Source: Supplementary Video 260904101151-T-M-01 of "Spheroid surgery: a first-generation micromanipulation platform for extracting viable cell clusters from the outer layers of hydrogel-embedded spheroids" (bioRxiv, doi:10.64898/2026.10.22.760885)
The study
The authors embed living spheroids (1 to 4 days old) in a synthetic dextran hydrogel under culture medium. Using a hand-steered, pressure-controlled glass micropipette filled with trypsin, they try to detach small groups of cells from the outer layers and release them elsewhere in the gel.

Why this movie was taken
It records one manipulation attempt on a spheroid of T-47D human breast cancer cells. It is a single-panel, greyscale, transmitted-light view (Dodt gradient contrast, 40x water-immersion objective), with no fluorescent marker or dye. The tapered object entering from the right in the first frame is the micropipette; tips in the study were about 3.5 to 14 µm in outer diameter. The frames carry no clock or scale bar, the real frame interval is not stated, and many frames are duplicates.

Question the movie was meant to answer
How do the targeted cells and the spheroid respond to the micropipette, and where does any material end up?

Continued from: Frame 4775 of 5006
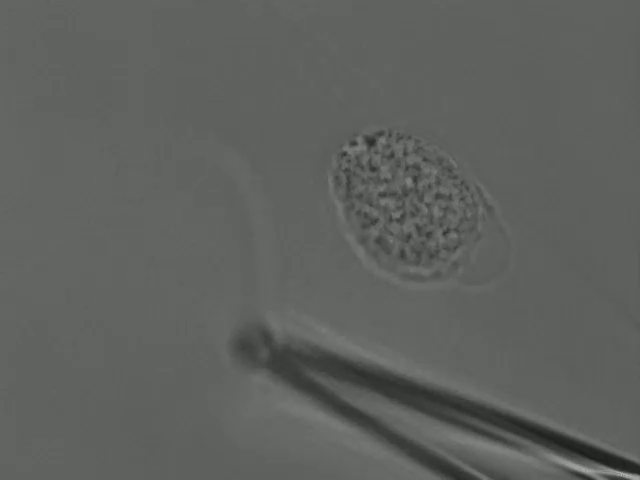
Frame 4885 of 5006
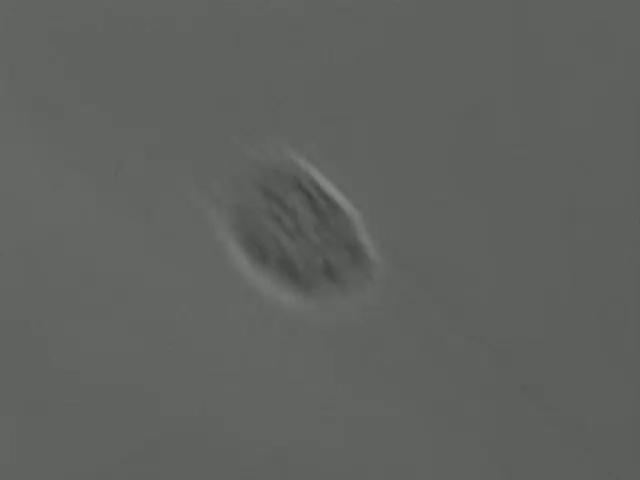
The captured cell stays behind once the pipette has left, which strengthens the case for true separation: no glass is in view and the cell is not pulled out into a tether. It shifts back and forth, but its long axis barely turns. A freely floating cell would be more likely to tumble in flow, so stage movement or jolting of a cell loosely held by gel is the likelier cause. A faint line beyond the bulge roughly follows the cell, which hints at a shared gel surface or a residual strand, but anchorage remains unproven.

The clear bulge is still present on the same side when the cell briefly sharpens midway. In a later, partly focused view it cannot be made out, so either retraction or a change of focal plane is possible. The streaks now crossing the cell change direction between moments, so they are motion blur and not stress fibres or rupture. The curved band is not seen after the tip leaves, which weakens a lasting gel track and favours outflow or a strand carried by the pipette. Viability remains untested.

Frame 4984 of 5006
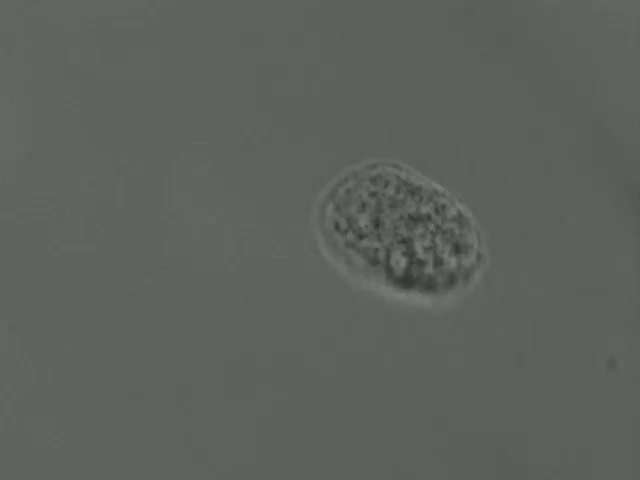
The freed cell is probably still in one piece with the pipette gone, and the injury looks less lopsided than before. The cell left view briefly, then a body returned through strong blur. Its size and dense granules match the earlier cell, so it is probably the same one, but the gap prevents proof. As it sharpens, it shows a single smooth ovoid outline packed almost edge to edge with coarse granules, plus a thin clear rim along one side and a few small bright-centred bodies, possibly vacuoles. No internal border appears, which favours one cell over a group.

The large clear bulge is not visible now, so my inference that cortical repair was weak or absent is no longer secure. The bleb may have shrunk as actin re-formed beneath its membrane, or granular cytoplasm may have filled it. Rotation or a different focal plane could also hide it, and the long axis has turned by about 15 to 20 degrees.

The dense granules and unrecognisable nucleus fit stress or early death but do not prove it. The cell is left outside the spheroid; neither survival nor anchorage is shown.

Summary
T-47D cells in a spheroid probably hold together through E-cadherin junctions, which this line needs to form spheroids (PMC6361217), and shared actomyosin tension, so the spheroid stretches as a connected tissue before it tears locally. Times are frame numbers, since no clock is shown. An outer body was pried at its base (683) and probably came free before 1310. Pulling then drew the outer layers into a cone (1310), from which a group of probably three or four cells tore (1552). The group compacted while still joined (1585), its exposed part shrank abruptly (1684), and it was lost from the tip by 1926. One elongated cell was next drawn out and then lost from the tip, while a further probe freed nothing (1926–2553). A long cone formed (3180), snapped and recoiled, yielding a fragment or small cell that soon left the mouth (3301). Another cell tore away and was probably released near the spheroid (3730–3785). Finally a large body, probably one damaged cell, was pulled off (by 4412), left the mouth (4643) and stayed behind after the pipette went (4885–4984). The spheroid remained cohesive throughout. Trypsin's contribution was never visible.

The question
The movie answers this partly. The spheroid's response is clear: it deforms collectively, tears locally and recoils, keeping a continuous margin (1310, 1552, 3180, 3301). One multicellular group was clearly detached and stayed joined during transport (1552–1585), but its fate is unknown; uptake, rupture and loss all fit 1684–1926. The elongated cell (before 2553) and the small piece (3301) have no certain end point. Two bodies do. The cell torn off before 3730 probably reappears free, with the same granules and clear cap, drifting beside the spheroid (3785). The last body separates from the pipette (4665–4775) and probably remains outside the spheroid, intact in outline but coarsely granular (4885–4984). Deliberate delivery, anchorage in gel and survival are not shown, and trypsin cutting cannot be distinguished from suction and pulling.

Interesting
1. The first group tore from the spheroid yet stayed joined and compacted (1552–1585), whereas later pulls yielded single bodies. Contacts at the edge may be weaker, more digested or simply more stressed than those within the group. I am confident of the cohesion, but not of its cause. E-cadherin-GFP imaging, with trypsin-free pulls at matched suction, would test this.

2. The last body has roughly twice the projected area of the earlier freed single cell, with coarse granules and a clear bulge (4643, 4775) that is not visible at 4984. It could be a swollen or giant cell, with a bleb later repaired or rotated out of view. Blebbing is probable; repair is uncertain. A membrane dye, an actin reporter, a nuclear stain, propidium iodide and z-stacks would separate these.

3. After the neck broke, the tissue snapped back quickly, then crept, its movement over equal steps falling to about a sixth (before 3301). This suggests elastic release followed by viscous rearrangement. I am fairly sure of the two phases, but duplicate frames prevent rate measurement. Timed recoil with and without blebbistatin would test actomyosin's role.

